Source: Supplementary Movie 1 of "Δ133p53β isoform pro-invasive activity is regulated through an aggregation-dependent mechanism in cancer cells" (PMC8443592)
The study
The authors examine Δ133p53β, a short p53 isoform lacking the N-terminal part of the full-length protein, in human cancer cells. They ask how it behaves inside cells and whether partner proteins, including p63 family members, affect it.

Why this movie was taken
It shows the isoform expressed alone, for comparison with movies of mCherry-ΔNp63α alone and of both proteins together. The cells are H1299, a human lung cancer line with no endogenous p53, transfected with a plasmid for wild-type Δ133p53β fused to EGFP. One panel: the grey image is transmitted light (apparently DIC) and shows all cells; green is taken to be the EGFP-tagged isoform, so cells without green have no visible signal. The description gives 5-40 h post-transfection. The methods give one image every 10 min for 16 or 32 h, which does not exactly match that span, so the frame interval is uncertain (169 frames). No clock or scale bar is visible in the supplied frames.

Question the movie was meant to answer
When and where does the tagged isoform's signal appear in living cells, and how is it distributed over time?

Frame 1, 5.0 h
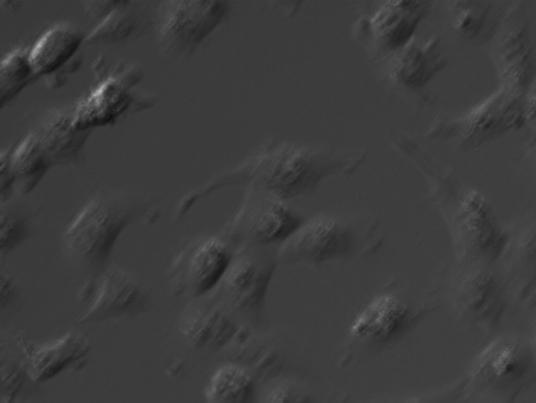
These are H1299 lung carcinoma cells, which make no p53 of their own, so any p53 protein here must come from the transfected plasmid. To produce it, a cell has to take up the DNA, get it into the nucleus (often helped when the nuclear envelope breaks down at mitosis), transcribe it and translate the fusion, and the EGFP must then fold and mature. Δ133p53β lacks the transactivation domains and the start of the DNA-binding domain, and its β tail replaces most of the tetramerisation domain. It retains a nuclear localisation signal, but the truncated core may fold poorly, so nuclear entry, cytoplasmic retention and aggregation are all plausible fates. Expressing it alone tests which it follows without added ΔNp63α.

At 5 h, no cell shows detectable EGFP, so the fusion is either not yet made or still below detection; the frame cannot say which cells carry plasmid. The population looks subconfluent and mostly attached: many cells are flat and spread, and a central one extends a long, thin process onto free substrate. A few are thicker and more compact, with strong relief, perhaps loosely attached or nearing division. This is the pre-expression baseline for judging later signal and changes in cell shape.

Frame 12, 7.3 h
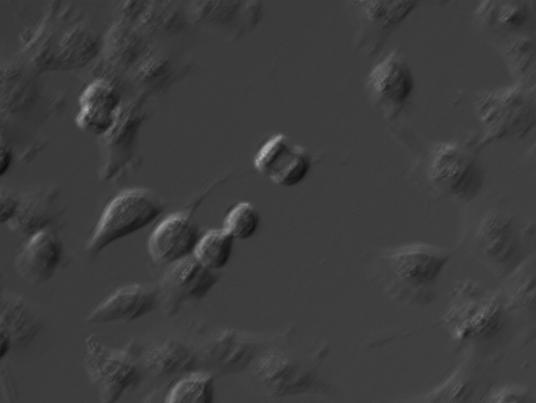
Several H1299 cells enter mitosis and divide, while EGFP stays undetectable in every cell. The central cell keeps its long process until late in the interval, then thickens to an oval and soon splits into two halves across a cleft, with only a thin strand left where the process ran. A neighbour that had drawn in its extensions and rounded is now two small touching spheres, and a cell in the crowded cluster has rounded and pinched into lobes, probably also in cytokinesis. Another central cell has just rounded. This fits the usual sequence of adhesion loss and cortical tension, then an actomyosin ring cleaving the cell.

The cells are thus proliferating at this stage after transfection. Nuclear envelope breakdown could let plasmid reach the daughters' nuclei, but nothing yet shows which cells carry it. The most compact cell in the crowded cluster at 5 h flattened rather than divided, so it was probably still spreading.

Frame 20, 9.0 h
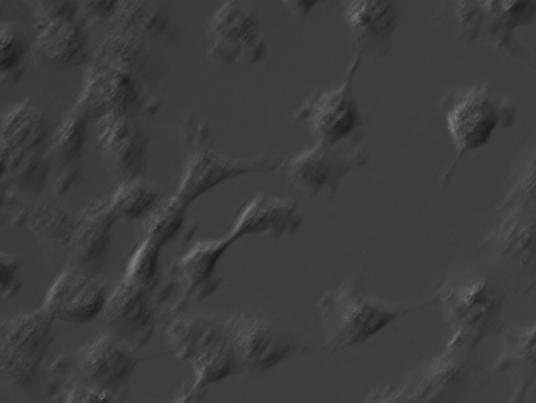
The H1299 cells finish a burst of divisions, and the daughters return to interphase shape by flattening and crawling apart. The central pair separates into two spheres. One daughter then elongates along the thin strand left by the mother's process, while the other blebs and spreads the opposite way. Such strands are probably retraction fibres, which in other cells keep adhesion sites through mitosis and guide re-spreading as cortical tension falls and Rac-driven protrusion resumes.

The large rounded neighbour and the teardrop cell, which rounds up first, both cleave by about 7.9 h and are elongating shortly afterwards. The earlier pair of small spheres ruffles, spreads and stretches into a dumbbell, with a narrow neck that is probably a lingering intercellular bridge before abscission.

EGFP remains undetectable in all cells, including these daughters, so passing through mitosis has not yet produced visible Δ133p53β. Their division and shape changes cannot be attributed to the isoform.

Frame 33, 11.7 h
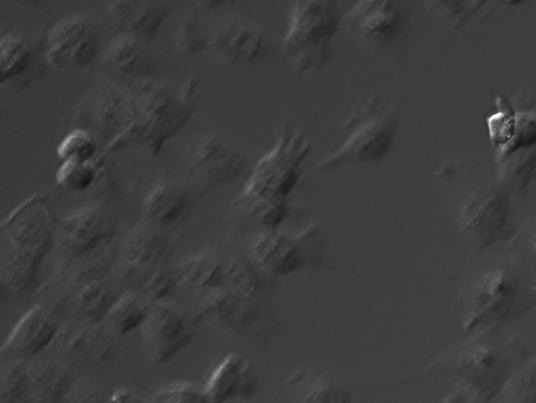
The H1299 cells mostly complete separation, flatten and migrate, while one new division begins. The dumbbell pair stays joined by its narrow neck at 9.4 h, but by 9.8 h the halves are apart. One is briefly compact and the other has joined the cluster, which supports the bridge reading; whether it was cut by abscission or pulled apart cannot be resolved.

Nearby, a central cell thickens, then spreads again with finger-like protrusions without dividing, so transient compaction here need not mean mitosis. Its neighbour extends a process into free space, then moves its body outward, leaving a tapered tail, as expected when front adhesion and rear contraction drive migration.

In the crowded group, a flat cell rounds by about 11.2 h and is two touching spheres by 11.7 h, so proliferation continues. A cell near the free space's far edge also rounds, but its fate is unclear.

EGFP remains undetectable in every cell, so Δ133p53β cannot be linked to these behaviours.

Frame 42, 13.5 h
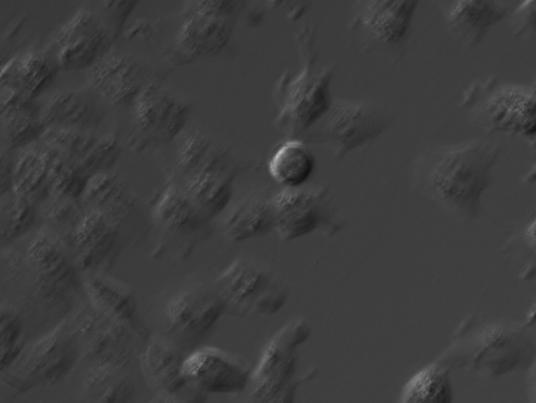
The H1299 cells keep dividing and moving, but rounding again has different outcomes. The new daughter pair in the crowded group flattens and is hard to distinguish from its neighbours by about 12.3 h. The central cell that earlier thickened and re-spread with finger-like protrusions now draws them in and rounds by 12.9 h. It is still a smooth sphere with no furrow at 13.5 h, consistent with mitotic rounding.

Its upper neighbour also becomes spherical by 12.9 h, but by 13.3 h appears as one spiky, spreading cell, so transient contractility and weakened adhesion probably rounded it without mitosis. The cell that rounded at the free space's far edge instead blebs and by 12.1-12.3 h shows two adjoining bodies across a cleft. That is probably a division: one body then flattens in view while the other lies at the edge of the field, so a failed split that closed again cannot be excluded.

Neighbouring cells in the crowded group stretch into a taut chain bordering an enlarging gap, then part by about 13.3 h, suggesting that migration pulls their contacts apart. EGFP remains undetectable, so none of this can be assigned to Δ133p53β.

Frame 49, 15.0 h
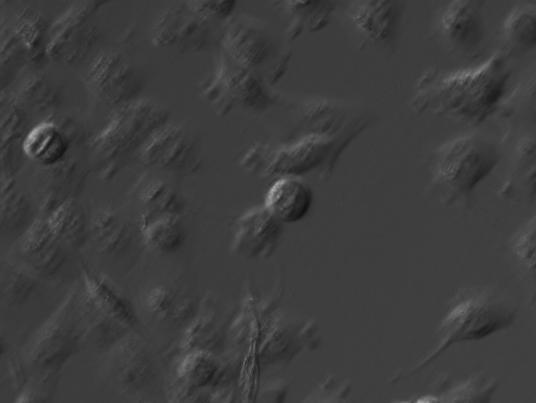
The H1299 cells go on dividing, and the central sphere confirms the mitotic reading. After staying round for about an hour on the nominal clock, it cleaves by 14.0 h into two lobes that bleb at 14.2 h. By 15.0 h they have probably re-spread as the elongated cells just above, though contact with neighbours makes it hard to follow each daughter. A cell below the central group rounds, splits by 14.2 h and flattens by 14.6 h.

Two more cells round up. In the crowded group, one becomes a sphere crossed by parallel bars, probably chromosomes aligned in metaphase or just separating in anaphase. The central cell's lower neighbour is also spherical by 15.0 h, with its fate still open.

Across the free space, a migrating cell trails a long, thinning tail, suggesting that its rear adhesions release slowly.

EGFP remains undetectable, so no cell here shows measurable Δ133p53β, and these divisions cannot be linked to it.

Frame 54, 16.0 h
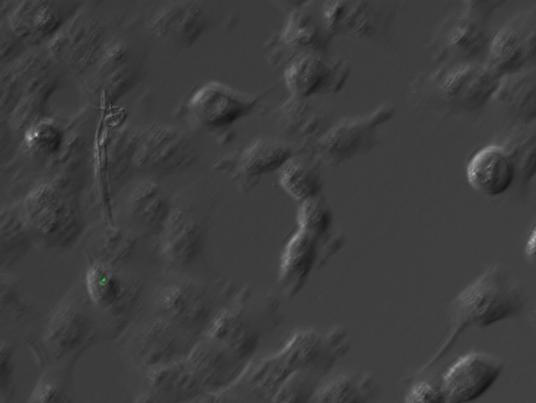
The first detectable Δ133p53β-EGFP appears in one H1299 cell, the spindle-shaped cell at the lower edge of the crowded group. A faint speck at 15.2 h becomes a tight focus that peaks at 15.6-15.8 h, about four times brighter, then eases by roughly a third by 16.0 h. No signal is visible across the rest of the cell. Expression has thus crossed detection with the protein concentrated in one spot rather than visibly filling the nucleus or cytoplasm. That fits early aggregation of a poorly folded truncated core, though a dim diffuse pool could lie below the display threshold, and the focus cannot be placed inside or outside the nucleus.

This cell shortens into a compact oval as the focus brightens, so rounding may have gathered the protein or brought it into focus and lifted the peak. EGFP-negative cells have compacted in the same way, so the isoform need not be the cause.

EGFP-negative neighbours keep dividing. The sphere with parallel bars is two daughters by 15.2 h, supporting anaphase. The central sphere shows a probable chromosome plate, then cleaves by 15.4 h, and its daughters begin re-spreading. A cell across the free space rounds up, probably entering mitosis.

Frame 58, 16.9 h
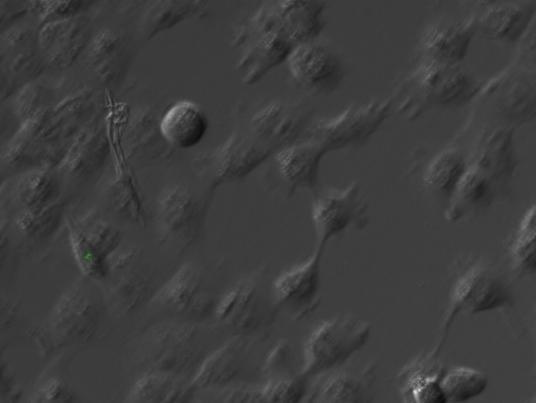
In the single EGFP-positive H1299 cell, Δ133p53β stays confined to one small focus with no visible diffuse pool, and the focus does not clearly grow or brighten. A focus that lasts about an hour on the nominal clock and moves with the cell favours a stable assembly over a passing fluctuation, though it could still be an aggregate, a nuclear body or a vesicle. The cell draws out a pointed process by 16.5 h and spreads again by 16.9 h, so its earlier compaction was reversible and ended in neither division nor death.

EGFP-negative cells keep cycling. The sphere across the free space cleaves by 16.2 h and its daughters flatten, confirming mitosis. A tailed cell beside the crowded group retracts and is a smooth sphere by 16.7 h, probably entering mitosis. The central pair, probably recent daughters, crawl apart and stretch their junction into a thin strand, perhaps a persistent intercellular bridge.

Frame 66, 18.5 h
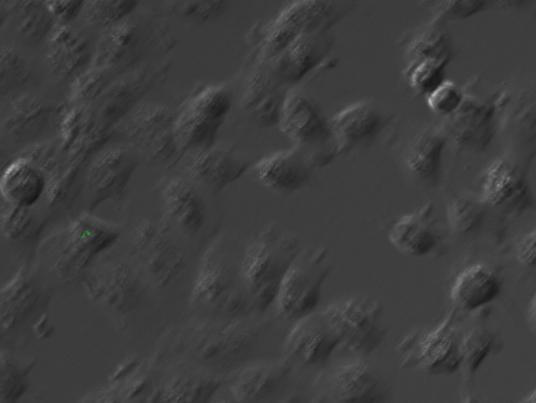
Δ133p53β-EGFP remains confined to a tiny perinuclear or nuclear spot in the same H1299 cell. By 18.5 h the focus looks like two or three adjoining specks, but at this size that could be either a small cluster of assemblies or focus and noise. There is no visible diffuse pool, and the cell spreads from a spindle into a broader polygon, so it tolerates this low signal so far.

EGFP-negative cells keep dividing. The sphere beside the crowded group cleaves by 17.7 h, confirming mitosis, and its daughters soon flatten; a cell in the upper cluster follows the same course. Across the free space, a spread cell retracts, is spherical at 18.3 h and is two spheres by 18.5 h.

The strand joining the central pair parts by 17.5 h, through abscission or rupture. The freed upper cell leaves probable retraction fibres, becomes compact and migrates across the gap without dividing, so its rounding probably reflects contractile detachment.

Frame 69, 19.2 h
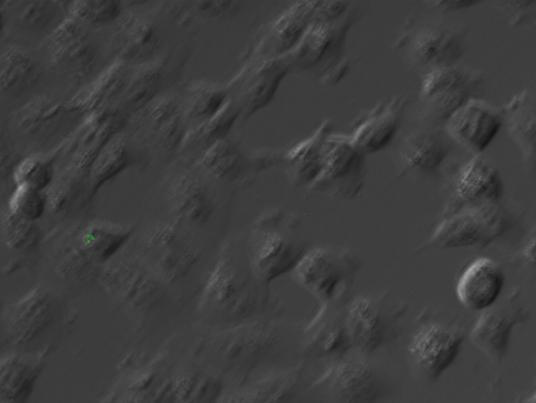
Δ133p53β-EGFP stays in one compact assembly in the same H1299 cell, near its thickest part, while that cell remains spread. The specks shift between frames without a lasting increase in size or brightness and no diffuse pool emerges. Any new fusion protein is therefore adding little to the visible signal. No second cell has crossed detection, so expression remains rare and late.

EGFP-negative cells keep cycling. The sphere at the outer edge of the crowded group furrows by 18.8 h and is two touching spheres by 19.0 h, confirming mitosis, while the new pair across the free space quickly loses its rounded relief and flattens. Near them, a cell that was drawing in its process becomes a smooth sphere, probably entering mitosis, whereas a compact cell beside the gap sends out a pointed protrusion and spreads without dividing.

In the centre, migrating cells converge. Straight, paired strands now connect two of them, probably stretched membrane or retraction fibres under tension.

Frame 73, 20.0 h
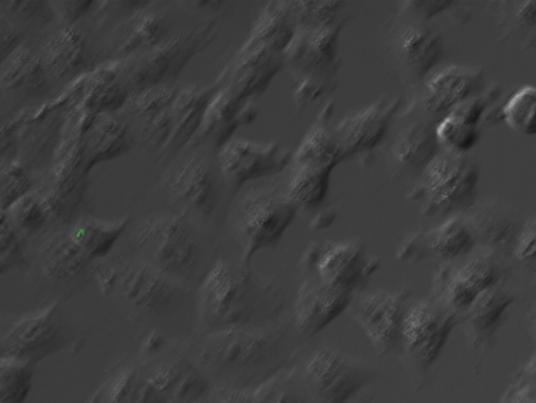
Δ133p53β-EGFP is still held in one compact assembly, about five nominal hours after it first appeared. The focus changes outline from frame to frame and looks slightly narrower at 20.0 h, but this is within its earlier flicker. Its host H1299 cell stays spread and tapered, with no diffuse pool and no second positive cell. A long-lived aggregate or other stable body remains likelier than protein filling a compartment, though its position relative to the nucleus is still unresolved.

EGFP-negative cells keep dividing. The sphere across the free space is two blebbing daughters by 19.4 h and flattens by 19.6 h, confirming mitosis and showing how quickly adhesion returns. The polygonal cell above it rounds, then cleaves by 19.8 h, and a cell at the outer edge becomes spherical. The pair beside the crowded group flattens.

In the centre, the paired strands vanish by about 19.6 h and the cells meet along a smooth, concave border, so that tension-bearing link was transient.

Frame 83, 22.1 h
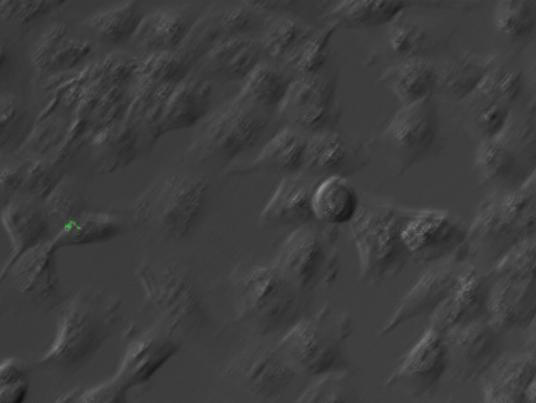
Δ133p53β-EGFP is accumulating in its existing assembly rather than dispersing. In the one positive H1299 cell, the displayed signal nearly doubles between 20.0 h and about 20.6 h, beyond its earlier flicker, then holds to 22.1 h while the narrow focus becomes a bent cluster of adjoining specks. Newly made fusion is probably joining existing aggregates or seeding new ones beside them. The host cell elongates with no visible diffuse pool, and the cluster lies toward one end of its thick part. That would suit a perinuclear deposit, but the nuclear boundary is not clear enough to exclude a nuclear one. No second cell is positive.

Among EGFP-negative cells, a central cell moves down against its neighbours, domes up by 21.5 h and is a smooth sphere with internal ring-like relief at 22.1 h, probably early mitosis with condensing or arranging chromosomes. Fine, straight strands fan out beside it, perhaps retraction fibres or a neighbour's taut edges. The blebbing daughters across the free space have flattened by 20.4 h.

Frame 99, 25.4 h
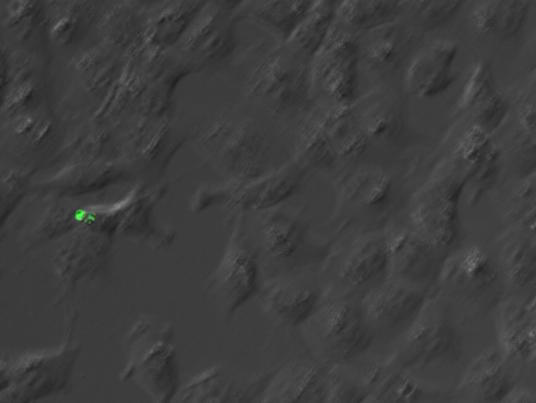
Δ133p53β-EGFP accumulates quickly and consolidates. In the one positive H1299 cell, the displayed signal rises about threefold as the loose specks of 22.1 h give way to a brighter, denser focus by 23.8 h and to a compact, rounded body with smaller specks beside it by 25.4 h. Still no diffuse pool is visible. This supports continued synthesis feeding an existing deposit, with small aggregates probably merging or being gathered together; transport along microtubules into an aggresome-like site is one possibility. Beside the deposit, a small rounded outline shows in transmitted light from about 23 h with little EGFP and gains signal by 25.4 h. It may be a vesicle or vacuole becoming coated, or a deposit too faint to register earlier. The host migrates and reshapes against its neighbours, ending beside a raised, taut-looking edge, so it remains motile despite the growing deposit.

EGFP-negative cells keep cycling. The central sphere cleaves by 22.5 h and its daughters flatten by 23.1 h, confirming mitosis. Below them, one cell domes at 23.1 h and re-spreads without visible cleavage, while its neighbour compacts by 23.8 h and is two spheres at 24.4 h, already flattening by 24.8 h.

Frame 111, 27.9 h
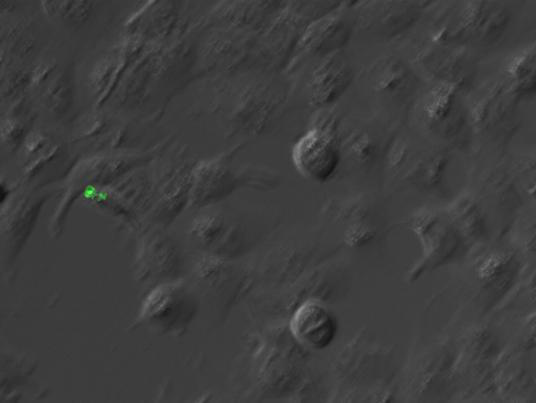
Δ133p53β-EGFP is held in a stable group of deposits, and its earlier growth has slowed. In the one positive H1299 cell, the displayed signal rises only about a tenth over 2.5 nominal hours, while the large rounded body and a smaller, compound companion stay side by side without fusing. At about 26.5-27.1 h the companion resolves into two parts, one elongated and one ring-like with a bright centre, before they overlap again by 27.5 h. Persistent separation argues against freely coalescing liquid droplets and fits solid-like aggregates, or bodies held apart by a scaffold. Still no diffuse pool is visible and the nuclear boundary remains unclear. The group travels with its host, which flattens by 27.5 h and ends along a concave edge of the free space as neighbours move away.

EGFP-negative cells remain active. A central cell contracts, then migrates to the crowded group trailing a long tail. Below the centre, a cell rounds by 27.5 h and shows a bar, probably its metaphase plate, at 27.9 h. Another, above it, becomes spherical by then, probably entering mitosis.

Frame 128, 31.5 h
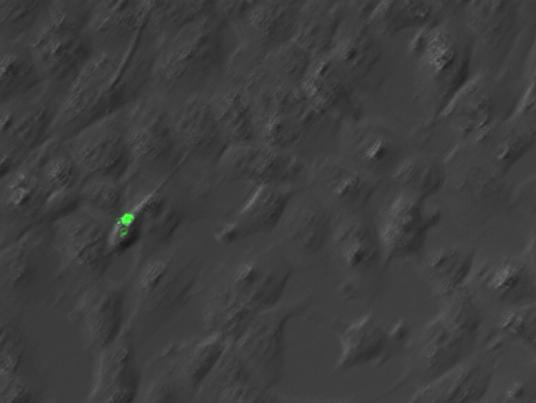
Δ133p53β-EGFP is accumulating again, mostly in one deposit. In the single positive H1299 cell, the displayed signal rises by about a third, and the mottled larger body becomes denser from 29.2 h and stays bright and filled to 31.5 h. Continued synthesis and capture is the likeliest cause, though the host also narrows into a thick spindle, which could pack the deposit more tightly or bring it into focus. From about 29.0 h the companion is clearly two bodies: a small knob against the large one and a fainter body beyond it that often looks like a ring. The ring may be a hollow shell or a coat around a vesicle rather than a solid aggregate; display thresholding could also hollow it out. There is still no visible diffuse pool.

The host pulls away from the gap's concave edge and ends compact, trailing a long thin process, without dividing. Its EGFP-negative neighbour is a sphere at 29.6 h, two at 30.2 h and flat by 30.8 h. Both central spheres cleave by 28.5 h, confirming mitosis and the metaphase plate, and their daughters re-spread. A further cell below them shows parallel bars at 28.8 h and divides by 29.2 h.

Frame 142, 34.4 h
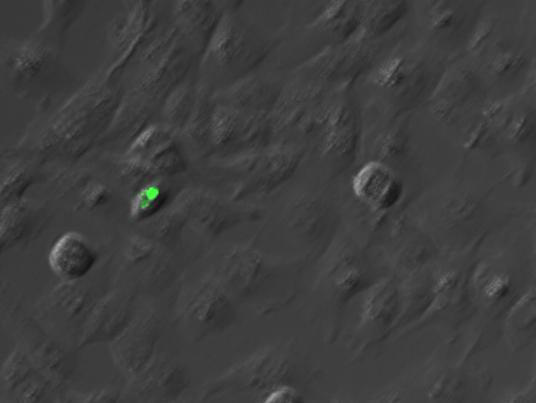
The positive H1299 cell becomes more compact while its Δ133p53β-EGFP keeps accumulating in the same group of deposits. The displayed signal rises by about a quarter from 31.5 h to 34.4 h. Most of the gain is in the knob and the ring-like body, although the large body is near the top of the display range and may gain unseen. The ring keeps its outline through changes in host shape, making a real shell or vesicle coat somewhat likelier, though thresholding is not excluded. By 34.0-34.4 h the smaller bodies look broader and partly filled, from added protein or crowding as the cell shortens. There is still no visible diffuse pool.

The host's long process thins, shortens and is gone by 34.4 h, leaving a small oval, probably through weakened adhesion and contraction. It has not divided in about 19 nominal hours of visible expression, but one cell cannot show that the isoform causes arrest.

EGFP-negative neighbours keep dividing: one pair cleaves by 32.5 h, and the cell at the far end of the host's process is a sphere with a probable metaphase plate at 33.3 h, two lobes by 33.5 h and flat by 34.2 h. At 34.4 h a different cell, between those daughters and the host, begins to rise. A central sphere then shows parallel bars, probably separating chromosomes, and a cell below the host rounds up.

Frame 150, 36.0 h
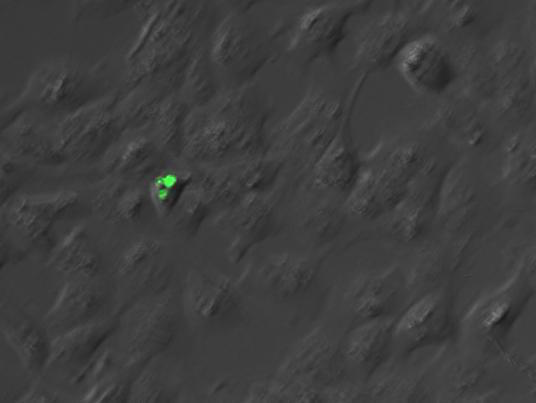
Δ133p53β-EGFP remains condensed in the positive H1299 cell, and its three bodies move apart enough to be told apart clearly. From about 34.8 h a small ring-like body lies beside the large filled one, and by 36.0 h a rounder body sits below with a gap between them. They are probably the earlier knob and ring, now spread out as the host turned or changed shape, rather than fragments of one deposit; individual identity cannot be followed through the crowding near 34.4 h. The displayed signal changes little after 34.6 h, so this is rearrangement more than growth. The bodies do not coalesce, which keeps solid-like or scaffolded assemblies favoured. There is still no visible diffuse pool. The host stays small, shifting from oval to wedge-shaped without dividing.

EGFP-negative neighbours divide almost together. The central sphere with parallel bars is two cells at 34.6 h, supporting anaphase. The sphere below the host and the raised cell above it, which first rounds fully, are both pairs by 35.0 h. All three pairs flatten by 35.8 h. Beyond a newly opened gap with a taut, curved border, another cell thickens into an oval, its fate open.

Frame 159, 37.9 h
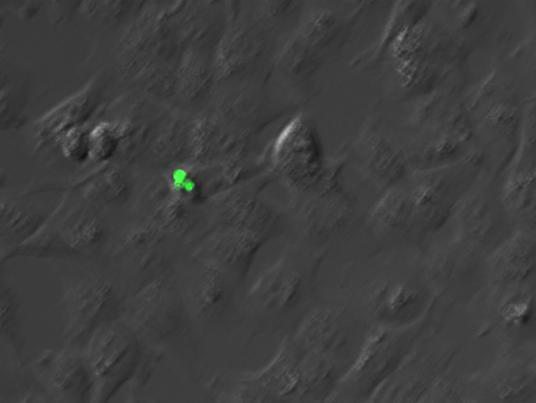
Δ133p53β-EGFP accumulates again while staying condensed as three bodies that turn together inside the positive H1299 cell. The displayed signal rises by about 40% from 36.0 h to 37.9 h, nearly all of it in the smaller bodies; the large one is at the top of the display range, so its own gain cannot be judged. The rounder body brightens by about half and fills in, through added protein, tighter packing or a shift into focus. The large, ring-like and rounder bodies keep their neighbours as the trio rotates by 36.7 h, and from about 37.3 h their signals run closer together without the bodies visibly fusing. This suggests solid bodies held in a shared site. The ring stays faint and no diffuse pool is visible. The host shrinks to little more than its deposits without dividing, perhaps through detachment or stress, but nothing yet shows death.

EGFP-negative neighbours keep cycling. The oval beyond the gap and a cell across from it are both spheres by 36.7 h and pairs by 36.9 h, then re-spread, confirming mitosis. Near the host, a flat cell rounds by 37.3 h, shows parallel bars, probably separating chromosomes, at 37.5 h and is two daughters by 37.9 h. A central cell domes, its fate open.

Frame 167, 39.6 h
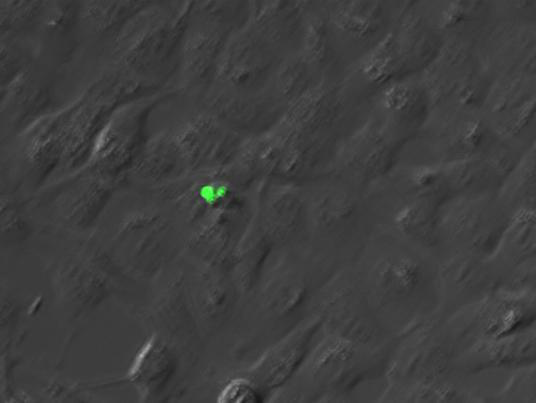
Δ133p53β-EGFP ends the interval still condensed, about 24 nominal hours after it was first detected, as the trio turns and packs more tightly inside the one positive H1299 cell. The rounder body swings from below the large one to beside it, mostly by 38.5 h, while the ring-like body swings with it, loses its dark centre and becomes a knob on the large body. Overlap or added protein could fill that ring, and partial fusion cannot be excluded; the rounder body stays distinct, so free liquid coalescence remains unlikely. No diffuse pool or second positive cell appears. The host remains tiny, without division or clear signs of death, but one cell cannot separate an isoform effect from overexpression stress.

EGFP-negative neighbours still cycle: the domed central cell cleaves by 38.1 h and its daughters flatten by about 39.0 h, confirming mitosis. The pair near the host also re-spreads. A cell at the lower edge is a sphere by 39.6 h, probably entering mitosis, while another contracts beside the gap, trailing a thin process.

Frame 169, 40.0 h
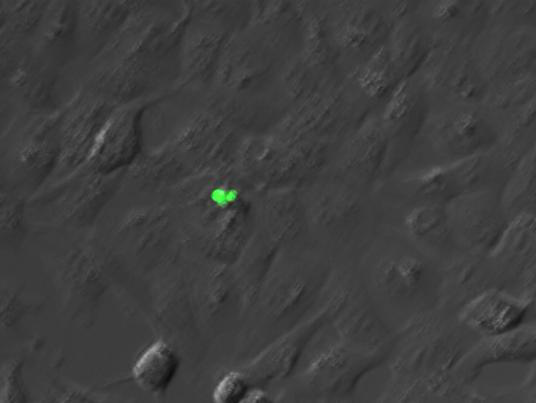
Δ133p53β-EGFP remains condensed to the end of the movie. The rounder body, already in contact with the large filled one, draws closer at 39.8-40.0 h, and the dip in signal between them becomes shallow. A notch still marks their outline, so they pack together, and partial fusion can be neither shown nor excluded at this resolution. The smallest stays a knob on the large body, and the group shifts slightly as a unit. No host outline can now be told apart from the flat cells around and beneath it, so my "tiny host" may be a shrunken cell or a remnant carried or engulfed by neighbours, and death cannot be excluded.

EGFP-negative cells remain active: the sphere at the lower edge is still whole at 39.8 h but is two touching daughters at 40.0 h, confirming mitosis. The contracting cell beside the gap becomes a raised oval, its process thinning, and another cell across the field thickens; both fates stay open.

Across this field, the isoform became visible in only one cell, from about 15 h, always as foci without a visible diffuse pool.

